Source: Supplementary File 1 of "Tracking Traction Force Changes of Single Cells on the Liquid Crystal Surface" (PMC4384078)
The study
The authors culture human keratinocytes (HaCaT line) on coverslips coated with soft cholesteryl ester liquid crystal, without added matrix proteins, and use deformation lines in the coating to estimate the forces single cells exert on the surface.

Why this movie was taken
It is the only supplementary file, and its caption gives no description. It appears to be time-lapse phase contrast of live HaCaT cells about 24 h after plating. No treatment or fluorescent marker is described for live imaging, so the colours should not be read as labels. In this method, the length of lines in the liquid crystal is taken to reflect local traction force. Single panel; the text gives 25× magnification and one image every 5 min for half an hour, but the printed clock runs from 000:00:00 to 002:05:00, apparently h:min:s. No scale bar is visible in the frames supplied. Whether this is a cell shown in the paper's figures is unsure.

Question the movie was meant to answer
Do the cell's shape and position, and the lines in the surface around it, change over time, and if so where?

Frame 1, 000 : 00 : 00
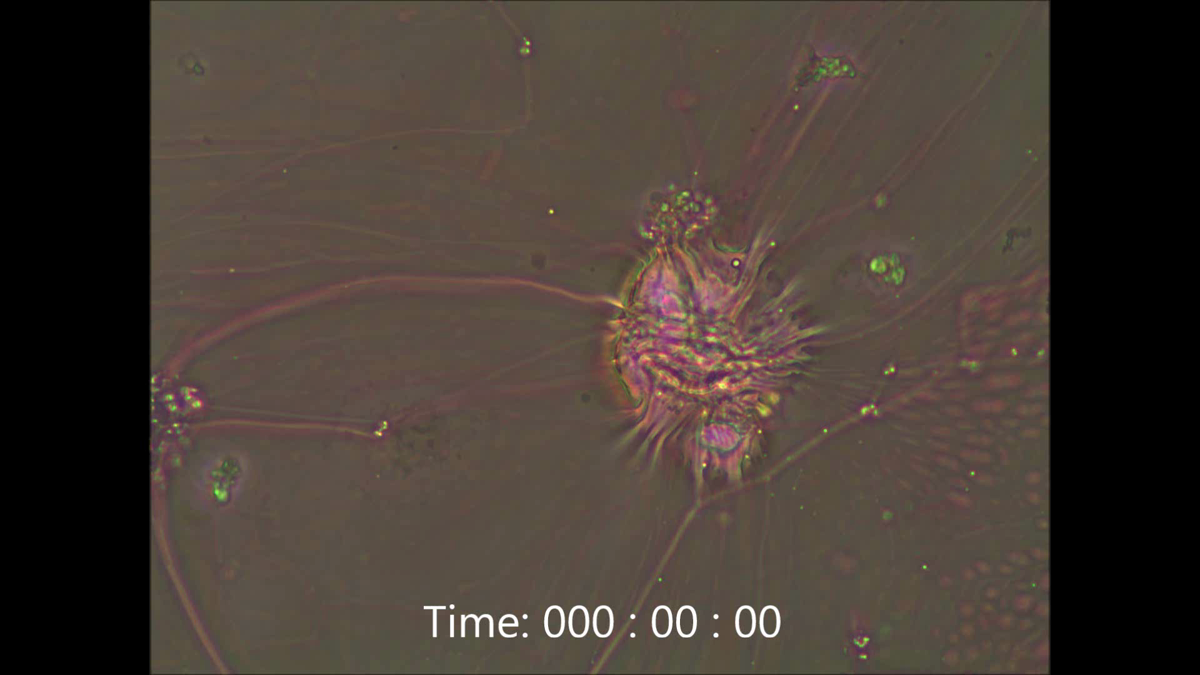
A keratinocyte, or a tight group of two or three, is gripping a soft liquid crystal film and appears already spread and under contractile load. Keratinocytes normally attach through integrins, clustered in focal adhesions and coupled to actin bundles that myosin II shortens. Because no matrix protein was added, they probably hold on through adsorbed serum proteins or matrix they secreted themselves. On stiff glass this pulling would be invisible, but the compliant film buckles, so contraction is recorded as lines.

Here the densest folds run side to side across the middle of the cell body, as expected if the film is being squeezed along the perpendicular axis. Finer lines fan outward from the margin, consistent with film being drawn inward at peripheral adhesions. The opposite flank has a smooth, curved border, so traction is probably uneven around the perimeter. Two smooth oval areas, one above and one below the folds, may be nuclei, which would favour more than one cell. The granular cluster at the upper end is perhaps a blebbing or dying cell.

The long strands crossing the field may be pre-existing film texture or transmitted strain. One frame cannot separate active force from folds left by earlier pulling; the time-lapse tests whether they lengthen, relax or move with the cell.

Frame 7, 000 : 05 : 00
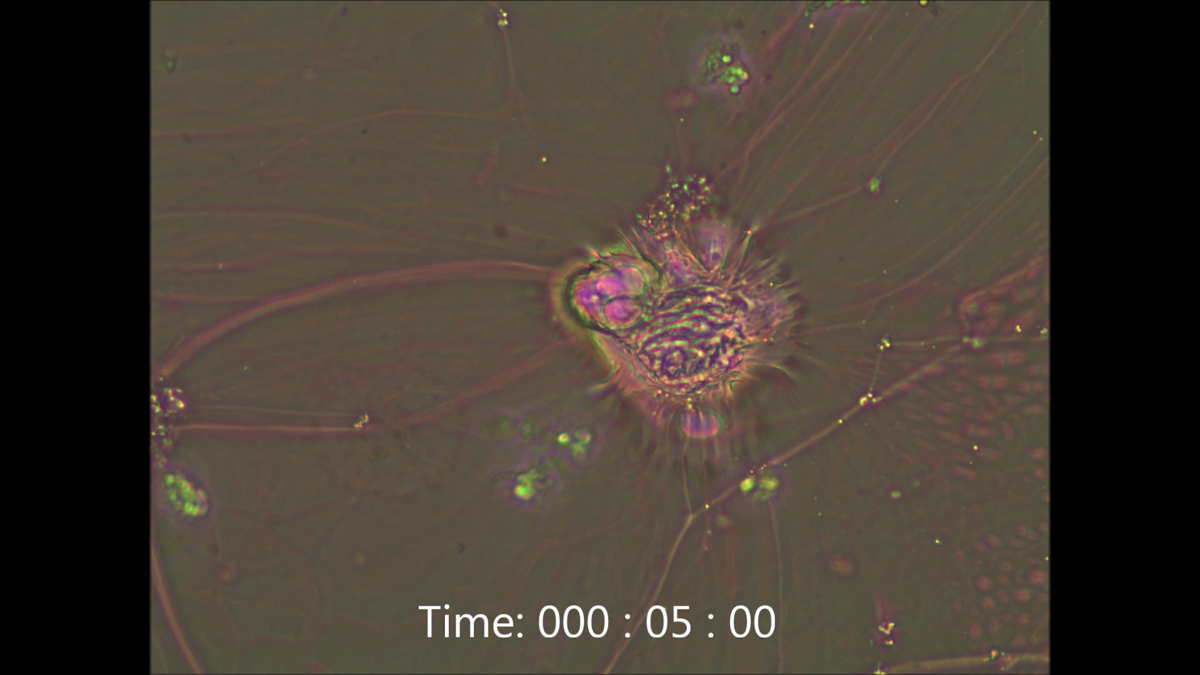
The keratinocyte group grips the film around most of its edge here, but one flank is raised and rounded rather than spread. A lobe bulges there behind a thick, dark, curved border and carries no radial folds, so its underside is probably barely attached. It holds two rounded bodies, which support more than one cell but could be nuclei, large blebs or vacuoles. A cell rounding up, or sliding over its neighbour, would fit. Two long strands in the film lead to this side.

Compact, curved ridges fill the centre, as expected if the cells squeeze the film beneath them. Short spikes fringe the opposite flank, and a faint fringe surrounds the rounded body at the lower end.

How the group reached this state cannot be read from the 0:00 picture. Between the two pictures film landmarks jump outward over a large part of the field, the central folds are wholly rearranged and a whole lobe appears. Elastic recoil after a sudden release could in principle do this, but a break in the record is more likely, with the 0:00 picture not truly the one before. The lobe's protrusion and any loss of grip were therefore not observed, and 0:05 is the safer starting point.

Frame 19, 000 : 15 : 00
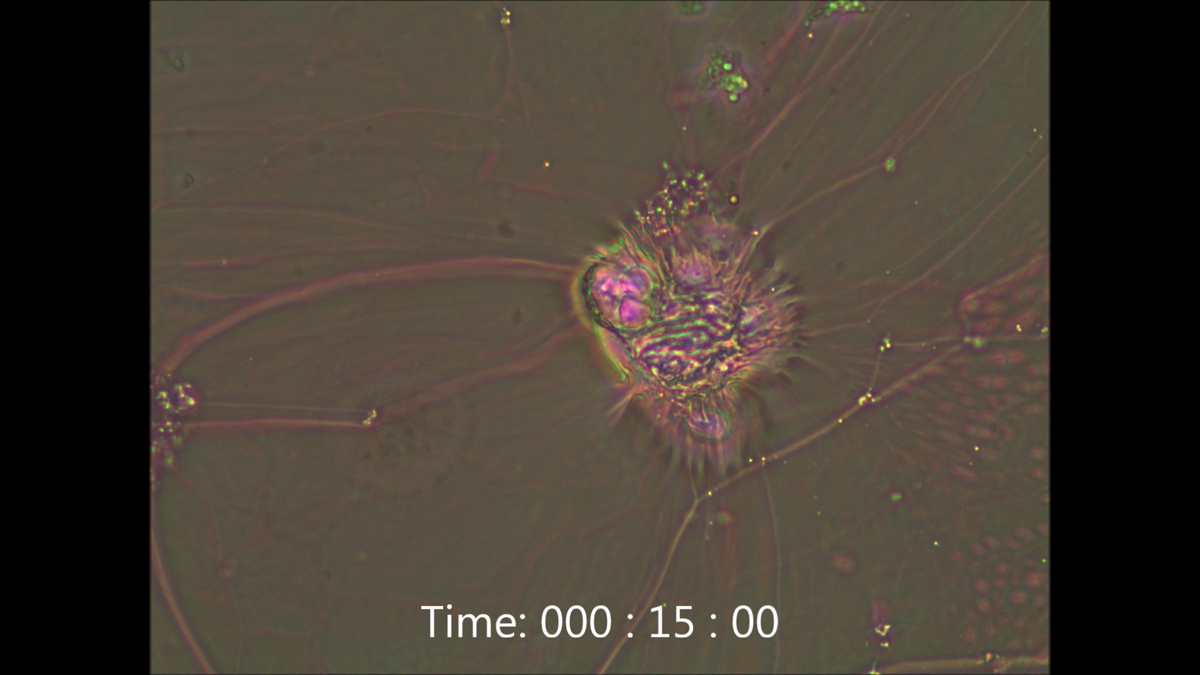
The keratinocyte group is spreading and strengthening its hold on the film. A thin margin is extended on the upper flank by ten minutes and is crossed by radial folds by fifteen, while the lower margin widens and its fringe of lines grows clearer. The strand junction below moves steadily toward the cells. Because landmarks to the right barely move, stage drift cannot explain this, and the lower film is probably being pulled in. New protrusions have probably formed adhesions that myosin then loaded.

Traction is still uneven: a particle on the upper-right strand moves away from the cells, suggesting local release or a pull from farther out, although another particle farther up on the same side moves slowly inward.

The rounded lobe draws inward a little, the left strand tip shifting the same way. It stays attached, which weakens the idea of a cell detaching. Its rounded bodies persist, making short-lived blebs unlikely; nuclei or vacuoles remain possible. The central ridges rearrange only modestly, so that compression is sustained.

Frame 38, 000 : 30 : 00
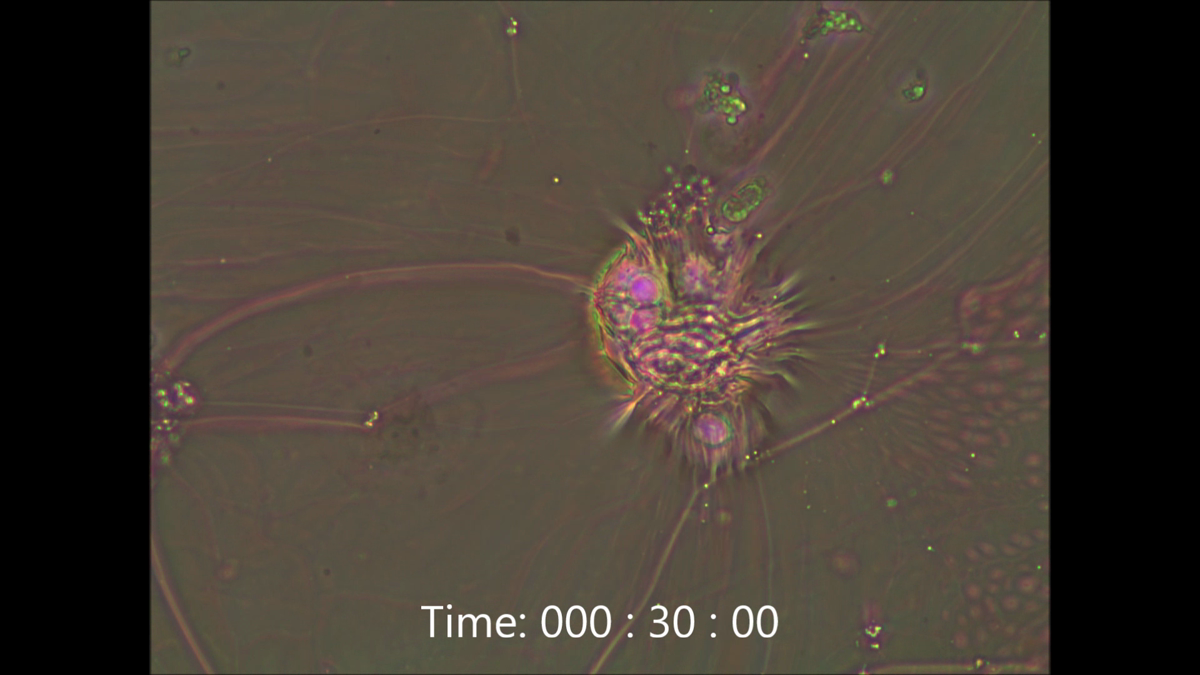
The keratinocyte group is now contracting more strongly against the film, turning its widened hold into greater traction. Film landmarks above, to the right and below converge on the cells, and the lower strand junction reaches their fringe. Lines along the right and lower-left flanks lengthen and coarsen, most clearly by thirty minutes. Myosin II is probably loading adhesions that have matured at these sites. The upper-right strand particle now shifts slightly inward, so the local release suggested earlier was at most brief.

The left lobe keeps drawing in and flattens, its strand tip following, and short folds appear at its edge, suggesting that this flank has begun to grip. Its two bodies become smooth discs, resembling the rounded body below, which favours nuclei over vacuoles and several cells, or one multinucleate cell.

A particle at the upper margin moves inward while its neighbour barely shifts, perhaps carried by rearward actin flow. The oval body beside it is probably a drifting cell or debris, since similar bodies come and go.

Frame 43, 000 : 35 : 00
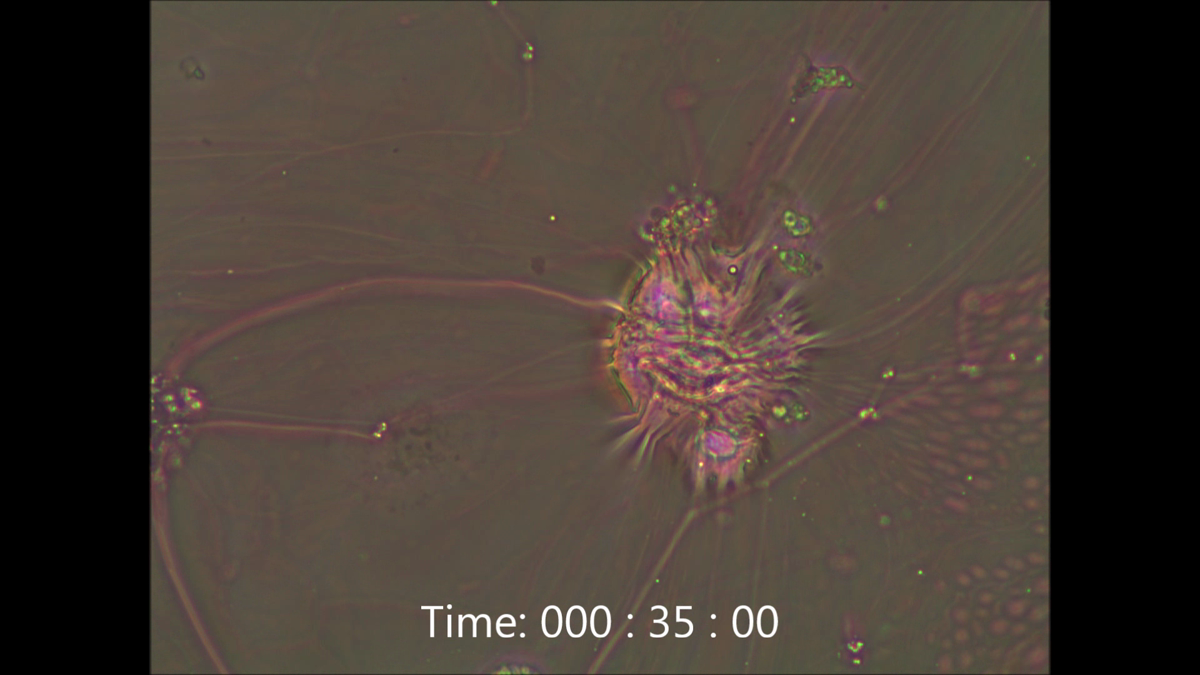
The keratinocyte group's behaviour between thirty and thirty-five minutes is probably not recorded, because this picture does not fit as the next step. Film landmarks at the upper right jump toward the cells by about ten times their usual five-minute step, and the central folds no longer match those at 0:30. They do resemble those at 0:00, as do the flat left border, the long lower-left folds and the shape of the lower body. Both pictures therefore probably come from the same stage of the culture, placed here out of order. A burst of contraction that happened to restore the earlier pattern is much less likely.

Read only as a state, the cells are well spread and pulling all round. Side-to-side bands cross the centre, long coarse folds fan from the right and lower-left flanks, and short folds mark the left border where the lobe had been. Above, a concave edge spans two attached regions, probably a contractile border under tension. The left strand runs straight into the border, as expected if the film there is stretched. The small refractile bodies nearby are probably loose cells or debris.

No change in grip, either strengthening above or slipping at the lower right, can be inferred from this step.

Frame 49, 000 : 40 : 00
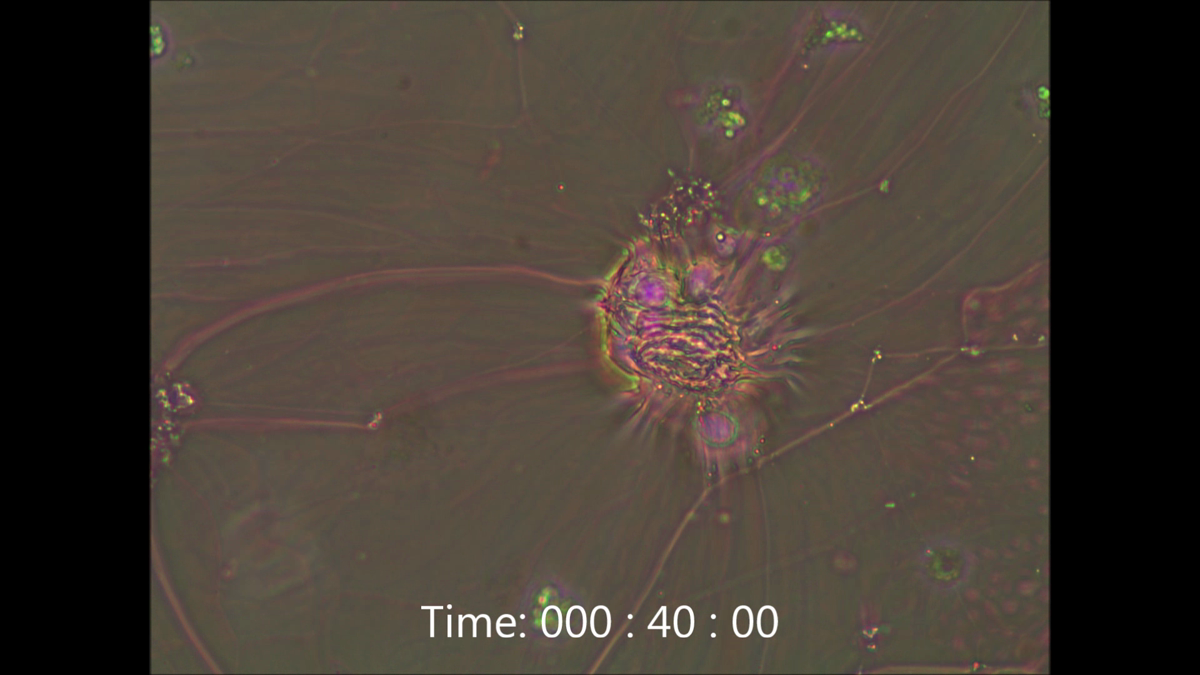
The keratinocyte group keeps drawing the film in while its edge folds shorten and its compression gathers into the centre. The safe comparison is with 0:30, ten minutes earlier, since the 0:35 picture appears misplaced. Over that time landmarks above, at the upper right and at the lower right all move closer to the cells, as do the particles by the lower strand junction. This is more than the slight drift explains, so the cells have not let go.

The lower-left and right-hand folds are nevertheless shorter and paler. Either a few adhesions slipped at the edge while the rest held, or the film flowed enough to smooth its folds under steady pull. A focus change also contributes, since particles look ringed here. Fold length and film displacement therefore need not report the same thing.

The central folds are packed into a compact oval, suggesting sustained compression, although focus exaggerates their sharpness. The left lobe is flatter still and its border has moved inward to a pointed corner where the strand joins, so that flank is probably pulling. Folds now run across one of its two bodies. The other, the body beside it and the one below remain smooth and round, again favouring nuclei.

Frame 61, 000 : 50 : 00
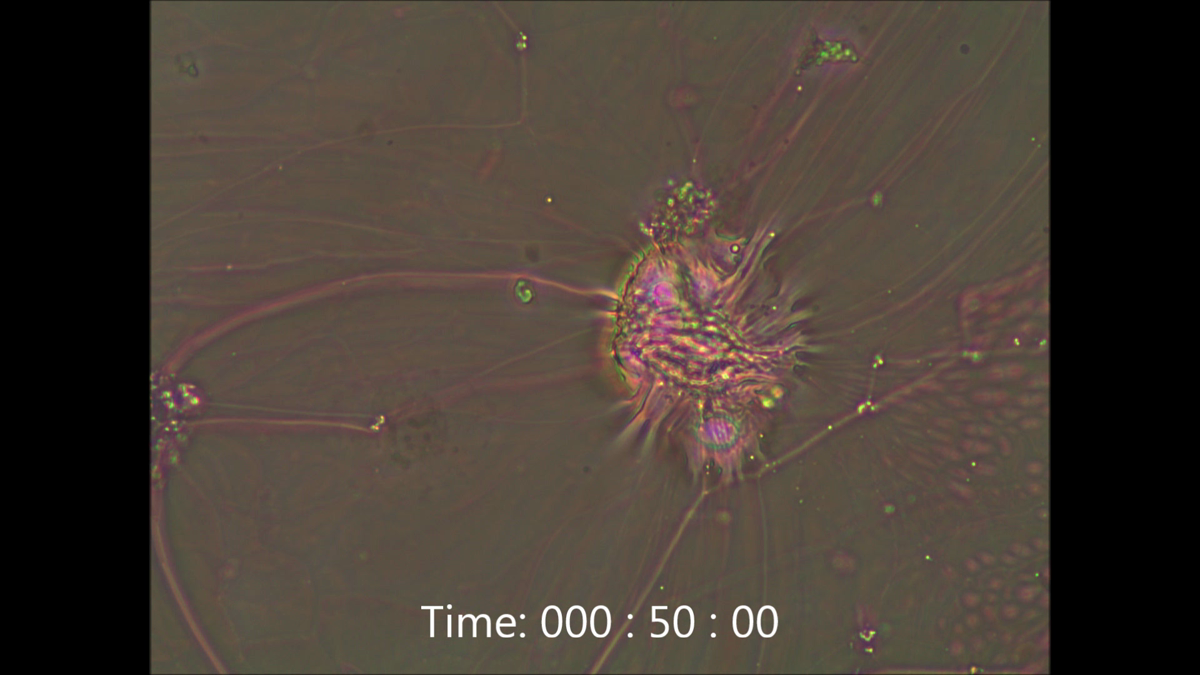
The keratinocyte group builds new edge folds on its right and upper-right flanks while it continues to haul film in, so its pull now shows in both folds and displacement. By forty-five minutes a sheaf of folds forms at the upper-right margin; by fifty it is longer and coarser, and the right-hand fan reaches farther out. The film's upper-right cluster and strand particle move toward the cells beyond the slight downward drift, fastest in the first five minutes, consistent with sustained myosin-driven pulling on freshly loaded adhesions. Lower-left folds also lengthen, though the return of focus makes some of this clearer. A junction particle at the lower right shifts outward, so the gain is not uniform.

Meanwhile the left border, its strand tip and the upper-left nucleus-like body move inward together, while the lower body only follows the drift. The left side is therefore retracting, possibly because its adhesions yield to stronger grip opposite; whether this begins migration is uncertain. The compact central folds spread into slanting bands toward the right flank, suggesting that compression is linking to that traction. Fine lines now cross the lower body, probably film folds beneath it.

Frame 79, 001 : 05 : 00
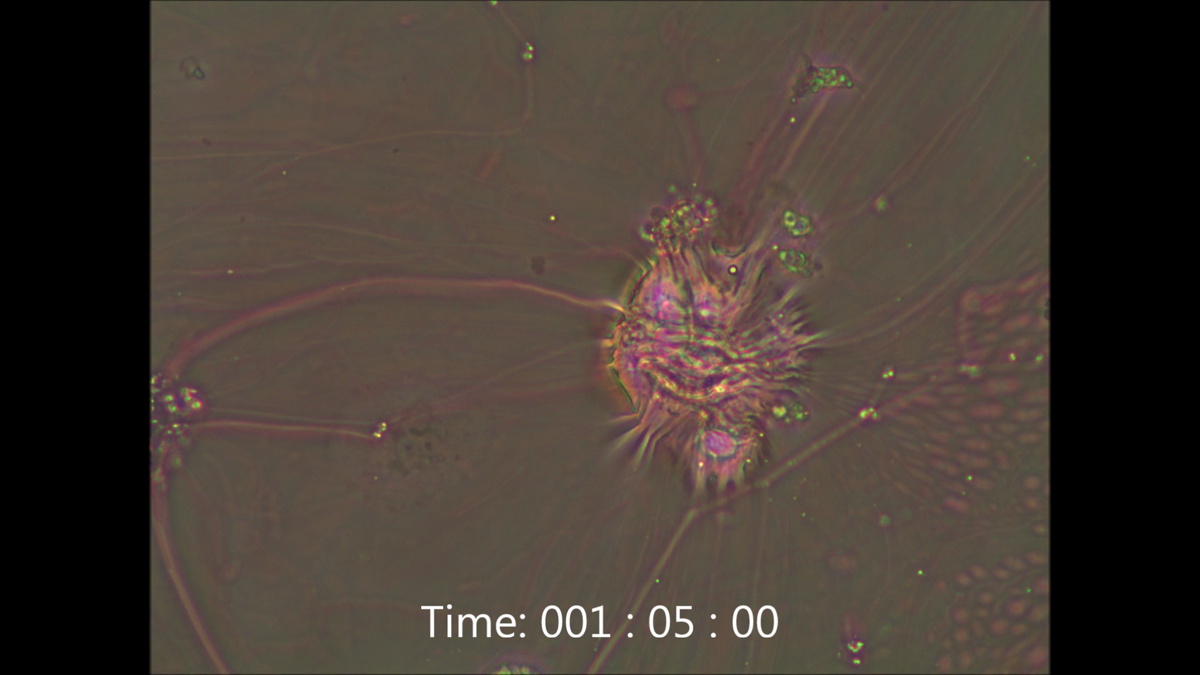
The keratinocyte group shifts traction along its vertical axis, hauling film in from above while losing grip below. The upper-right cluster and the particle beside it move steadily toward the cells, well beyond the slight drift and rotation of the field, as does a particle at the upper margin. Long folds now run up through the upper region toward the granular cluster, beside a concave upper border that probably marks a tensed contractile edge.

Below, the strand junction moves away and the fringe narrows, as expected if adhesions slip and film recoils, though the lower nucleus-like body only follows the drift. Lower-left folds lengthen and the right-hand fan persists. The central folds join into longer slanting ridges reaching that fan, so compression and right-hand traction probably remain mechanically linked. The left border now largely holds its place, which weakens the earlier suggestion that its retraction might begin migration. Two rounded bodies flank a deep upper groove, compatible with nuclei in neighbouring cells or a fold in one multinucleate cell.

This stretch also settles the two misplaced pictures. The 1:05 picture is the one already shown at 0:35, down to the loose bodies, and the 0:00 picture fits between 0:55 and 1:00. Neither records an earlier cycle of grip and release.

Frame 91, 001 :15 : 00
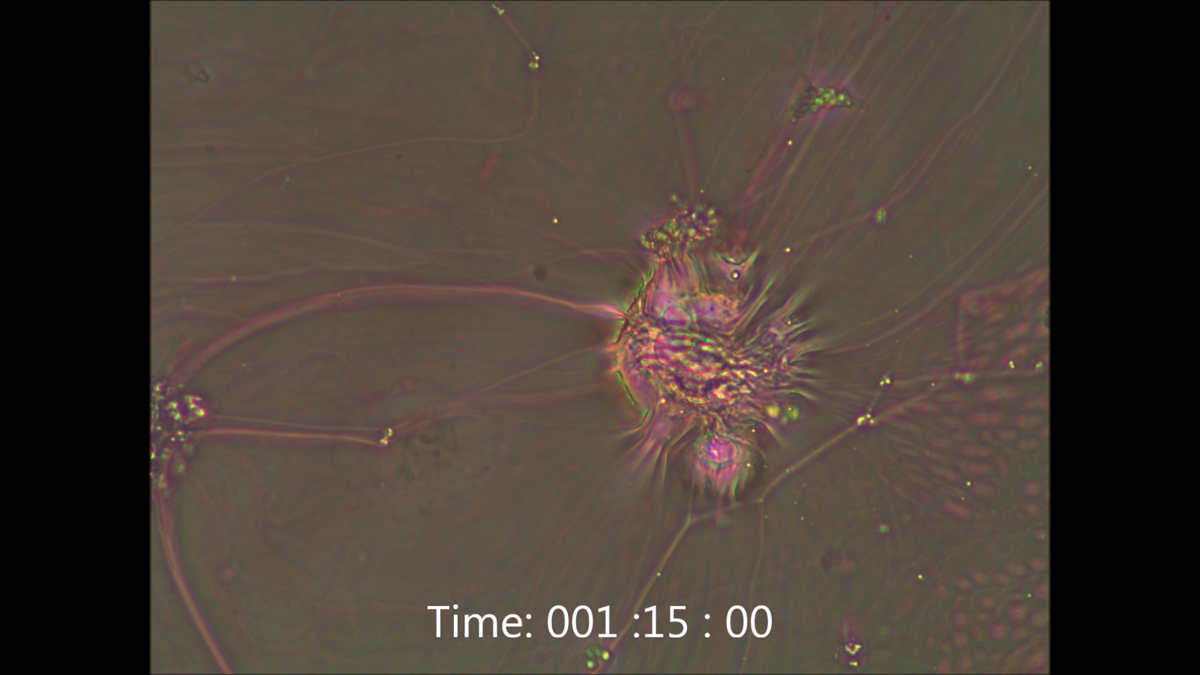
The keratinocyte group keeps reeling in film from the upper right and strengthens its traction there, while its hold below stays as it was. The upper-right cluster and nearby particle move toward the cells well beyond the slight downward drift, mostly by 1:10, and by 1:15 the right and upper-right folds are longer and coarser. Below, the strand junction, the fringe and the rounded body all move down by about the amount of the drift, so the adhesions that slipped there earlier have neither let go further nor recovered. The rounded lower body stands out more clearly from the central folds, which may only mean that fewer folds cross it.

The central ridges pack into finer, slanting folds aimed at the right-hand fan, again suggesting that compression and traction there are linked. The deep groove between the two upper bodies fades by 1:10, which favours a transient fold over a cell boundary. The particle at the upper margin merely drifts, giving no sign of inward flow there. Two bodies beside the upper right vanish, supporting their reading as loose cells or debris.

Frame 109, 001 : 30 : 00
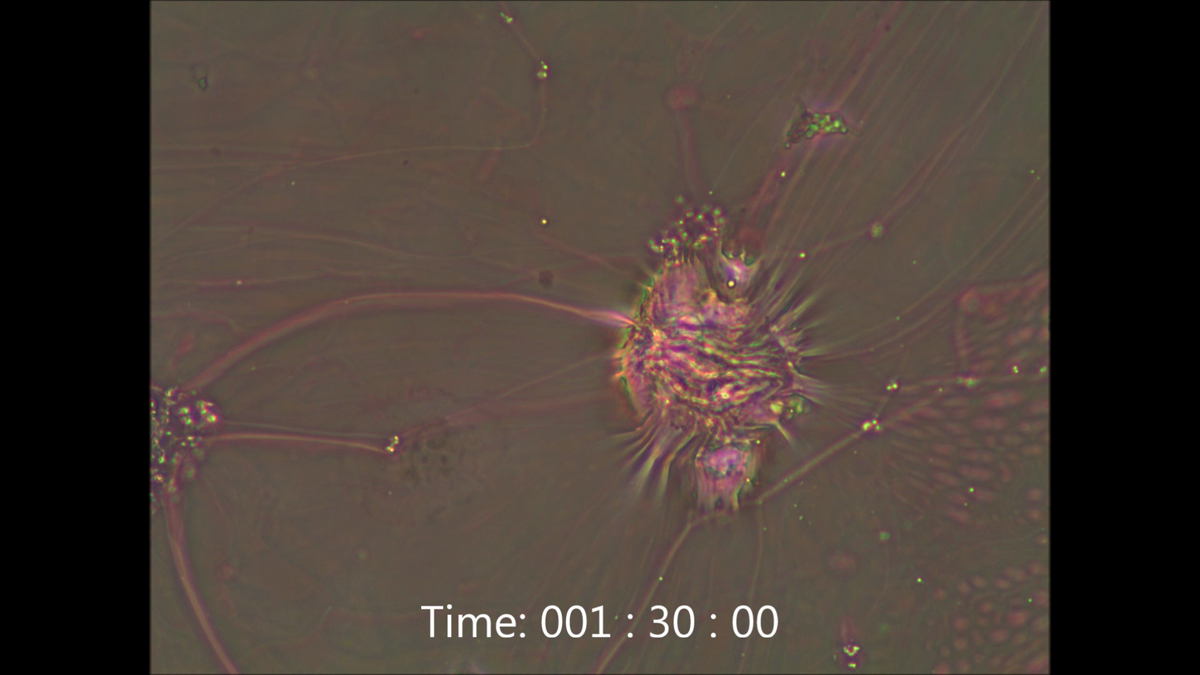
The keratinocyte group strengthens its grip below while still hauling film in from the upper right, so the slip seen below by 1:05 is beginning to be made good. The field drifts down and slightly right, yet the lower strand junction stays almost in place, and the gap between it and the cells narrows. Lower-left folds lengthen and coarsen, mostly by 1:25, consistent with adhesions re-forming there and myosin loading them. The rounded lower body broadens and folds extend from its far edge, which advances slightly beyond the drift; the cell around it is probably flattening and pulling.

The upper-right cluster and nearby particle travel inward well beyond the drift, so traction there is sustained. The central folds lengthen into broader side-to-side ridges, as expected if opposed pulls from above and below squeeze the film between them.

A cleft now separates a small upper-right lobe from the main body, reopening the possibility of a cell boundary. The granular cluster again looks like separate beads, as it did in the first half hour, so focus may explain this better than a dying cell breaking up.

